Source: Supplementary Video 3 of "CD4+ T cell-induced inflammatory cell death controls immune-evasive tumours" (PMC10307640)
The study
The authors transplant HCmel12 mouse melanoma cells into the skin of mice, treat the tumours by adoptive T cell transfer (with cyclophosphamide, an adenoviral vaccine and injected innate immune stimuli), and compare how CD4+ and CD8+ T cells act in the tissue.

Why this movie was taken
It is one of a set filming CD4+ or CD8+ T cells in control or Jak1-knockout tumours. Here the tumour is Jak1-KO (unresponsive to interferon, lacking MHC-I and MHC-II; also made unpigmented), filmed in an anaesthetised mouse by intravital two-photon microscopy at the invasive margin, 5 days after transfer. Left: 3D reconstruction, TRP-1-specific CD4+ T cells in green (eGFP), tumour cells in blue (tagBFP). Right: T cell tracks, each showing the last 7.5 min, green in stroma and cyan inside tumour; the grey semitransparent surface is the tumour outline drawn from tagBFP. Clock in min:s, 00:00 to 28:30, about 90 s per frame. Scale bar 100 µm.

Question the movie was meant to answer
How do the transferred CD4+ T cells move at the margin of this tumour, and does their movement differ between stroma and tumour?

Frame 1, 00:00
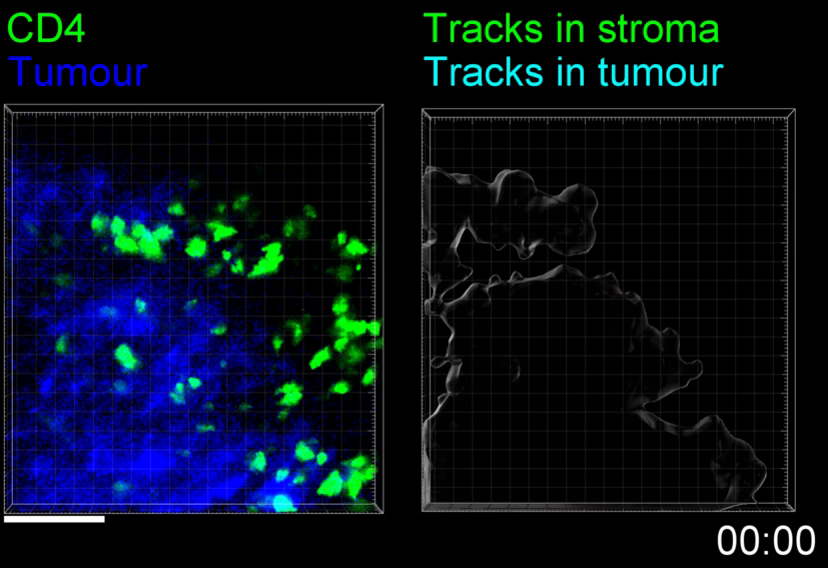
At the invasive margin of this melanoma, TRP-1-specific CD4+ effector T cells meet tumour cells they cannot recognise directly. CD4+ T cells read peptide on MHC-II, which these Jak1-knockout cells lack, so any TRP-1 must be shown to them by host antigen-presenting cells, such as dendritic cells or macrophages, that have taken up tumour material. Those cells are unlabelled here. In other tissues, T cells crawl by amoeboid motion at several micrometres per minute, and slow or stop when they find antigen. The tracks will therefore test whether the cells search or linger, and whether that differs between stroma and tumour nests.

Five days after transfer, the T cells have reached the tumour and are unevenly distributed. Most eGFP+ cells lie in the stroma just outside the tagBFP+ mass, or gather along the edge of a tumour lobe near the cleft separating it from the main mass. Fewer are scattered over the tumour, where overlap in the 3D view leaves their depth uncertain. Several stromal cells are elongated, suggesting polarised crawling, while others are rounded or packed into clusters, probably around shared presenting cells or vessels. No tracks exist yet, so these shapes only hint at behaviour.

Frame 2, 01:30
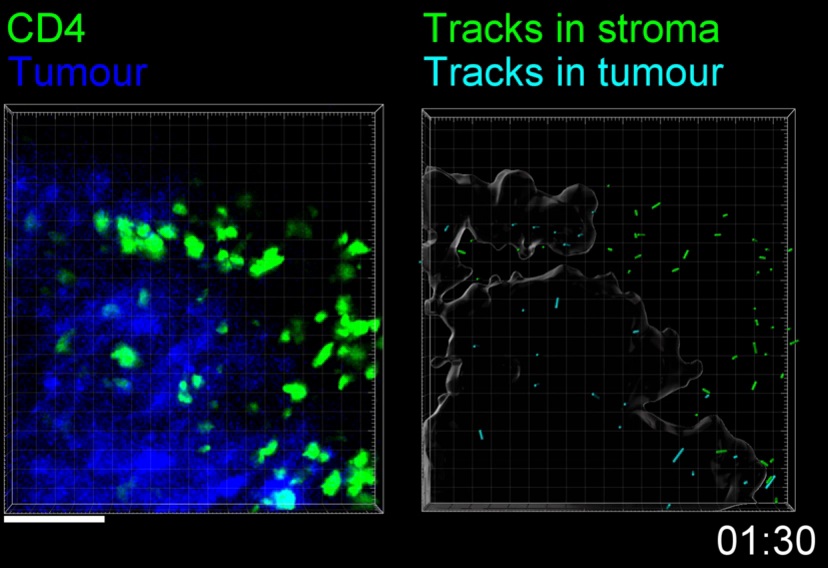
Over this first 90 s, the CD4+ T cells crawl at very different speeds in both compartments, so the tumour is not simply a barrier to movement. The first track segments range from near-points to about 15 µm, roughly 0 to 10 µm/min. One of the longest belongs to a T cell inside the tumour's lower margin, which changed from rounded to elongated as it moved. That is the polarised, amoeboid crawling expected of a searching T cell.

Many neighbours remain in place while changing shape. The large T cell deeper in the tumour broadens with little displacement, and the tight cluster at the upper lobe stays together. These cells could be held by unlabelled antigen-presenting cells or confined by dense tissue. The tracks assign most of that cluster to the lobe itself, so it is better placed within the tumour edge than just beside it.

Stromal segments point in mixed directions, with no evident convergence on tumour. One interval is too short to compare the compartments.

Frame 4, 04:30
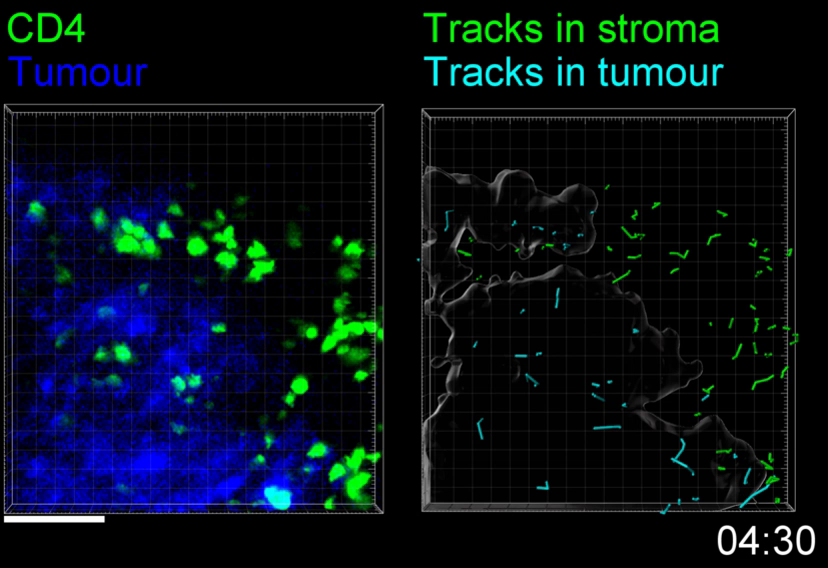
The CD4+ T cells are splitting into two behaviours, crawlers and lingerers, and both are found among cells assigned to the tumour. The fastest one left a packed stromal group beside the tumour's lower tip and crawled about 45 µm in 4.5 min (about 10 µm/min) along or into that tip, reaching the edge of the imaged volume. The next-longest tumour tracks span about 25–30 µm, close to the longest stromal ones (about 25 µm). One T cell near the lower margin turns sharply, while another runs almost straight through tumour tissue. This fits motile search with occasional turns, and shows that T cells can find passable routes between tumour cells lacking MHC-II.

The upper-lobe cluster still barely moves, while a T cell farther along the same lobe travels about 15–20 µm. The lobe as a whole is therefore not impassable; local contacts, probably with unlabelled antigen-presenting cells, or tighter packing may hold the cluster. Stromal T cells also mix short, bent paths with longer ones, without common direction.

The deep T cell I described as broadening now resolves into two bodies, either neighbours parting or a division.

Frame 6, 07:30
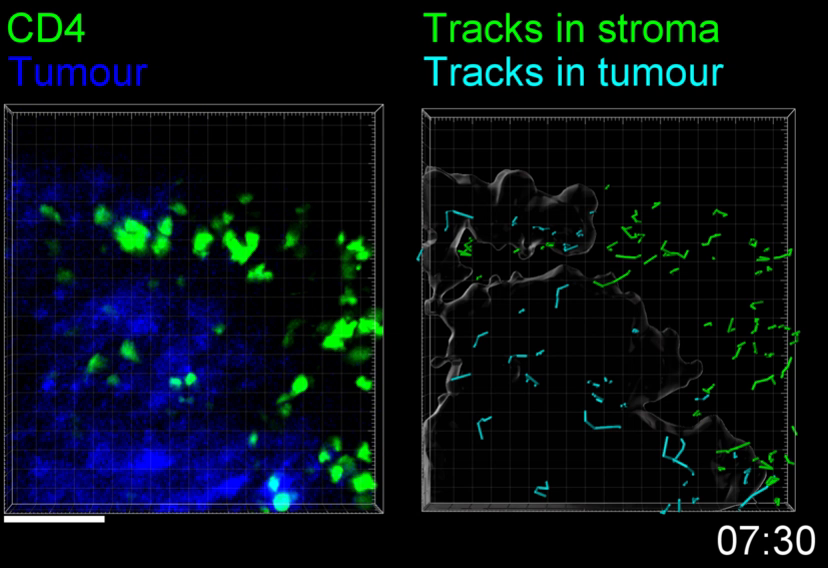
The CD4+ T cells inside the tumour are now searching locally instead of just passing through. With a full 7.5 min of history, the cell that ran straight near the lower margin has turned almost at right angles, covering roughly 50 µm at about 6–7 µm/min. A T cell in the upper lobe has also turned sharply and elongated along its new heading. Such turns could mean following gaps between tumour cells or re-polarising after brief contacts. The stroma has movers too: one T cell has crawled about 40 µm along the tumour edge toward the cleft, so no clear compartment difference appears.

Lingering also persists. The core of the upper-lobe cluster holds, and stromal T cells nearby have drawn into a touching group, perhaps around an unlabelled presenting cell or simply by crowding. The two deep bodies that came apart are now over 30 µm from each other, because one has become a crawler while the other stays. They are probably neighbours that had overlapped, since a cell usually rounds up to divide, though the start of the split does not exclude division. A separate deep pair, compact, round and about 15 µm apart, stays in place; both cells were already there as neighbours at 00:00.

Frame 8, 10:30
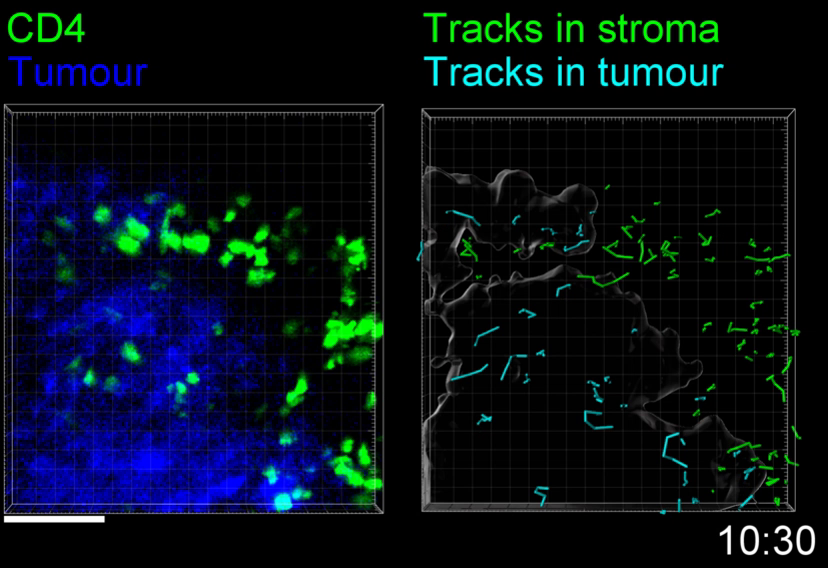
The CD4+ T cells in the tumour keep switching between crawling and pausing, so the crawler and linger groups I described are better seen as temporary states. The T cell that had turned at right angles has now doubled back and halted, covering about 50 µm in 7.5 min but ending only about 20 µm from where that path began. Another tumour T cell's path has shrunk from an extended track to a tight knot, so it has nearly stopped, while one farther along the same side keeps a fairly straight course. Turning back revisits the same tissue, as local search would, though gaps between tumour cells could also steer it.

In the stroma, the cell following the tumour edge has advanced about 15 µm farther toward the cleft, probably guided by that boundary. The touching stromal group has loosened into a string of more distinct bodies, some still in contact, arguing against a tightly fixed cluster there. Of the two deep T cells that came apart, the crawler is now nearly 50 µm from its former partner, so that contact or overlap was short-lived. The separate compact pair stays about 15 µm apart, one cell irregular again, as if probing without leaving.

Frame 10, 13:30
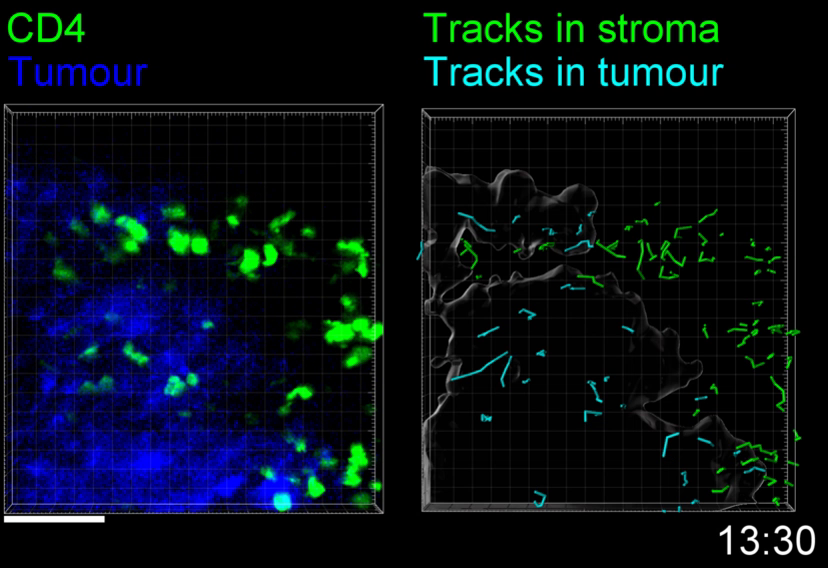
The CD4+ T cells keep exchanging roles, which strengthens the view that crawling and pausing are temporary states. In the stroma, the T cell that followed the tumour edge has stalled near the mouth of the cleft: its path shrinks from about 50 to 25–30 µm as old segments expire while its front stays put. The tumour T cell that doubled back adds no path either. An unlabelled presenting cell or a dead end could hold either one. Meanwhile, the straight mover in the tumour extends its path to about 60 µm, near 8 µm/min, so loss of MHC-II on tumour cells does not leave all T cells stuck.

Shape and travel remain separable. One deep T cell stretches from rounded to elongated but barely advances, suggesting probing or re-polarisation in place. The deep pair also stays together, one cell now broad and lobed. The upper-lobe cluster has thinned: its joined outline covers less than half its starting area, while T cells beside its stromal side have moved outward. Its cells are therefore not all held firmly. Stromal T cells near the lobe regroup, two becoming compact while others crawl outward, so there is still no collective inward movement.

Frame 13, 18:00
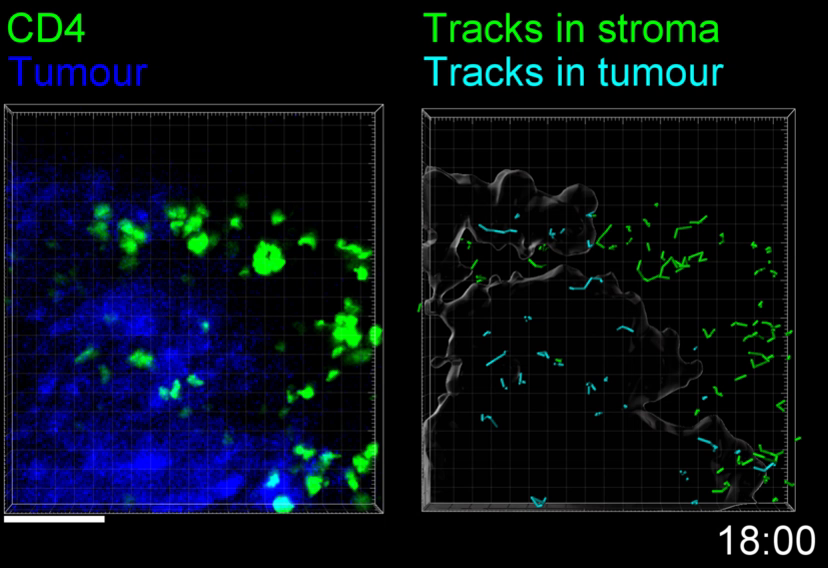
The stromal CD4+ T cells outside the cleft have gathered into a rosette, the clearest sign so far of local assembly. Two separate bodies met, merged into one outline, then formed a compact ring about 30 µm across with a small dark centre, while bent stromal tracks end around it. T cells probably surround an unlabelled antigen-presenting cell that displays tumour peptide on its own MHC-II; a small vessel, or simply a gap between crowded cells, could look the same. A second stromal cluster farther out also became more compact.

Inside the tumour, more T cells are pausing. The straight mover's track has shrunk from about 60 to 20 µm as its front stayed in place, and most other tumour paths are short. Movement is not blocked, though: one T cell advanced about 25 µm along the upper lobe and another crept along the cleft edge.

The broad member of the deep pair now resolves into two bodies. Three bodies could already be seen here at 00:00, so these are probably three neighbours that overlap and come apart again, not the products of a division.

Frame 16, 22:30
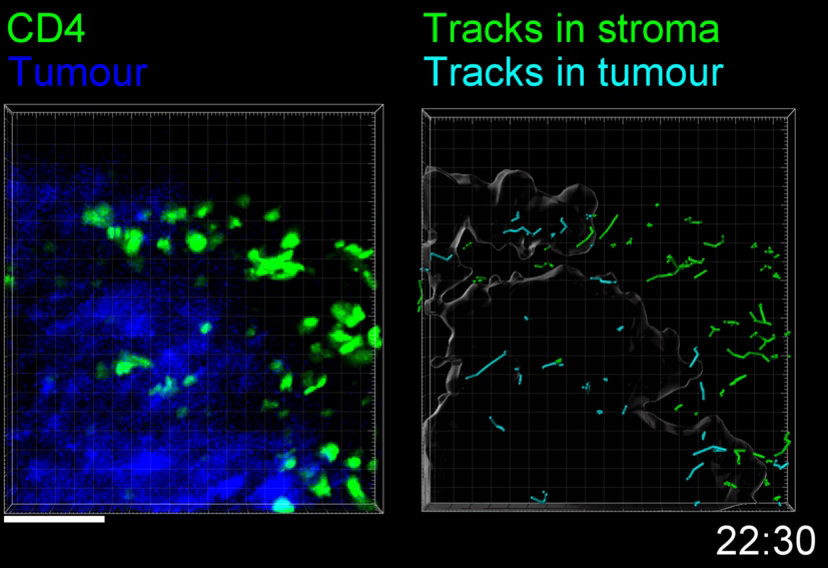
The CD4+ T cell rosette has opened up, so its ring was a brief arrangement rather than a lasting structure, although its cells stay in contact. They stretch into a branched chain about 55 µm across while a neighbouring T cell draws in and touches its end. Shifting T cells around a stationary presenting cell could do this, but so could crawling along a shared stromal fibre or vessel. The farther cluster also loosens into separate bodies, making tight, sustained packing less likely there too.

Between that cluster and the tumour edge, two T cells advance steadily tumourward, each by about 20 µm (4–5 µm/min). This is the first hint of coordinated inward movement, but two cells cannot establish recruitment.

Inside the tumour, the straight mover ends its pause by reversing. It is now retracing its own route, already about 45 µm back along nearly the same line, which suggests that a gap or fibre channels it in both directions. Its eGFP dims on the way, probably because the route runs deeper. The upper-lobe mover gains another 20–25 µm, and a deep T cell stretches out but creeps only about 10 µm. The deep trio remains in place.

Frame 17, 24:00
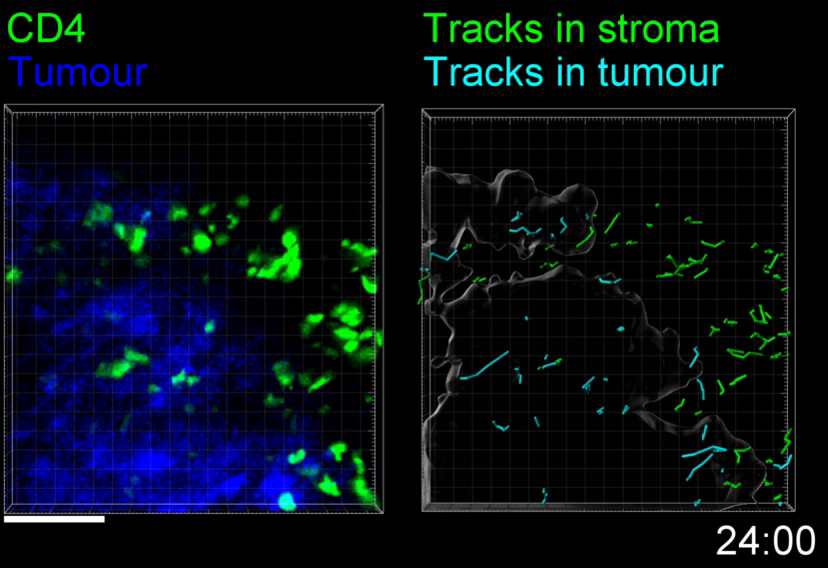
The CD4+ T cells in the stroma are rearranging more than travelling. The branched chain has become an L-shaped group about 50 µm along each arm, now incorporating the T cell that had touched its end. Remaining joined through rosette, chain and bend makes a chance crossing less likely; an unlabelled presenting cell or stromal scaffold probably keeps them together. The T cells between the farther cluster and the tumour change shape and overlap but gain little ground, so the hint of coordinated inward movement weakens.

Inside the tumour, a deep T cell moves about 15 µm and now appears to touch a neighbour, though depth overlap could mimic contact. The nearby trio stays in place but draws into two elongated outlines. Near the lower margin, two tumour tracks lengthen to about 35–40 µm in opposite directions, one inward and one toward the edge. That fits individual search better than a shared inward pull.

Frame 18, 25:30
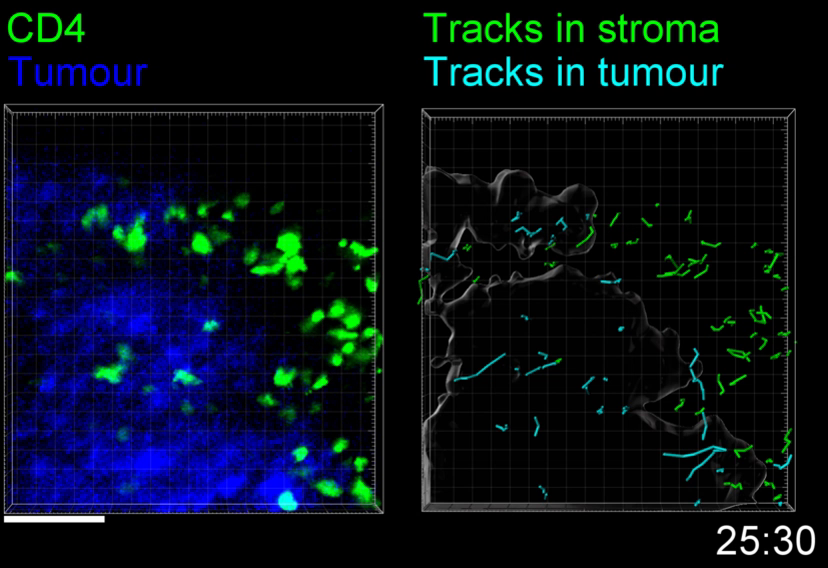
The fastest CD4+ T cell movement is now inside the tumour. Near the lower margin, the inward-moving T cell adds about 20 µm in 90 s (roughly 13 µm/min), stretching its nearly straight path to about 60 µm. Such a burst suggests the cell has found an open route between tumour cells, but its eGFP is now barely above background, probably because it is moving deeper, so the speed rests on one track step. The T cell that reversed has gone back along almost its whole 60 µm route to where that path began, strong evidence for a reusable path. No visible stromal track exceeds about 30 µm. This is still a difference among a few fast cells, because many tumour T cells keep short tracks.

In the stroma, the L-shaped group partly loosens: a T cell separates from the end of one arm, and the corner draws into compact bodies still in contact. Its members therefore probably come and go around a shared site, an unlabelled presenting cell or scaffold. Nearer the tumour, one T cell rounds up in place.

The deep trio reshapes again without dispersing. Its neighbouring pair now forms one continuous outline, consistent with sustained contact, though depth overlap remains possible.

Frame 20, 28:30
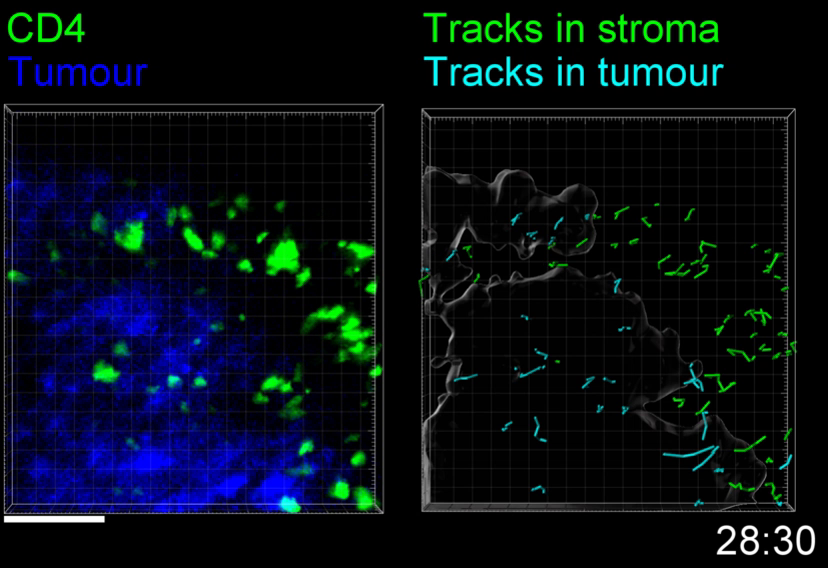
By the end of the movie, the CD4+ T cells are still mostly slow, with a few crawlers in both compartments. Around 60% of the tracks that can be separated span less than 10 µm over 7.5 min in stroma and tumour alike. In the tumour, two former leaders add no more path: the T cell that sprinted inward and the one that retraced its route. Both have faded from view, so they may have moved too deep to follow, and a pause cannot be claimed. In the stroma, a T cell beside the lower tumour lobe extends its path from about 15 to 35 µm, most of it in the last 90 s. The tumour's lead in speed therefore rested on a few cells, and no clear compartment difference remains.

Contacts also turn over. The deep tumour pair I read as in sustained contact has separated to about 25 µm, so that contact was brief or only depth overlap. The L-shaped stromal group contracts to a compact core as T cells detach around it, while the farther cluster joins into an arc. Such persistent cores with exchanging members fit local antigen-presenting hubs in the stroma, but those cells are unlabelled, so this remains a guess.

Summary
In this tumour, which lacks MHC-II, CD4+ T cells can recognise TRP-1 only on host antigen-presenting cells, unlabelled here. At 00:00 the transferred cells already lie mostly in the stroma and along a tumour lobe, with fewer scattered over the main mass. Most stay slow: about 60% of separable tracks span less than 10 µm in 7.5 min. A minority crawl at about 6–10 µm/min over several minutes, the first leaving a stromal group for the tumour's lower tip by 04:30. Individual cells switch states. One tumour T cell doubles back and halts by 10:30. Another runs about 60 µm, pauses from 13:30 to 18:00, then retraces its route by 25:30. A stromal cell following the tumour edge stops near the cleft. In the stroma, a group forms a ring at 18:00, opens into a chain at 22:30, bends at 24:00 and is compact again at 28:30 as cells detach. The upper-lobe cluster thins to a smaller core. A faint tumour T cell sprints at 25:30 (about 13 µm/min on its track) and is then lost from view. Most T cells remain in the stroma at 28:30, with no wave of entry. Local antigen-presenting hubs probably explain the clustering, but the movie cannot show them.

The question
The CD4+ T cells move individually, alternating crawling, turning and pausing without a sustained common direction, and their movement does not differ detectably between stroma and tumour. Separable 7.5-min tracks at 13:30, 21:00 and 28:30 have a median span of about 6 µm in both, with 62% under 10 µm in both. The same measure does find slower tumour tracks in the companion movie of CD8+ T cells in a control tumour, so it can detect such a difference. Slow or confined movement is therefore the rule in both compartments, though the longest single paths at 24:00 and 28:30 are inside the tumour. The companion movie of CD4+ T cells in a control tumour also shows mostly short tracks in both; those here are slightly longer, but one movie each, with different frame intervals and crowding, cannot show what Jak1 loss changes. True 3D speed, arrest time and straightness, from more mice, would settle it.

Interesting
First, the stromal group reshapes around roughly one place from 18:00 to 28:30 while members leave. It could be an antigen-presenting hub, though a vessel or fibre scaffold is possible. Confidence is moderate for a persistent group, low for its cause. In the pancreas, effector CD4+ T cell arrest depends on MHC-II (PMC5778106), and companion movies of this study show CD4+ T cells beside CD11c-Venus cells, with longer paths under anti-MHC-II. Repeating both in Jak1-knockout tumours, with vessels labelled, would test this.

Second, one tumour T cell goes out and back along almost the same 60 µm line, and other long tumour tracks are nearly straight. T cells may follow gaps or collagen through the tumour. Confidence is high that the cell retraced its path, low for what guided it; second-harmonic imaging of collagen could compare track and fibre directions.

Third, a rounded eGFP+ body at the lower tumour margin stays almost fixed throughout, overlapping strong tagBFP signal. It could be an arrested T cell against a tumour cell, a dying T cell, or a phagocyte holding both proteins. Its immobility is clear, its identity is not: depth overlap could mix the signals. Single-plane imaging with death and macrophage markers would distinguish these.

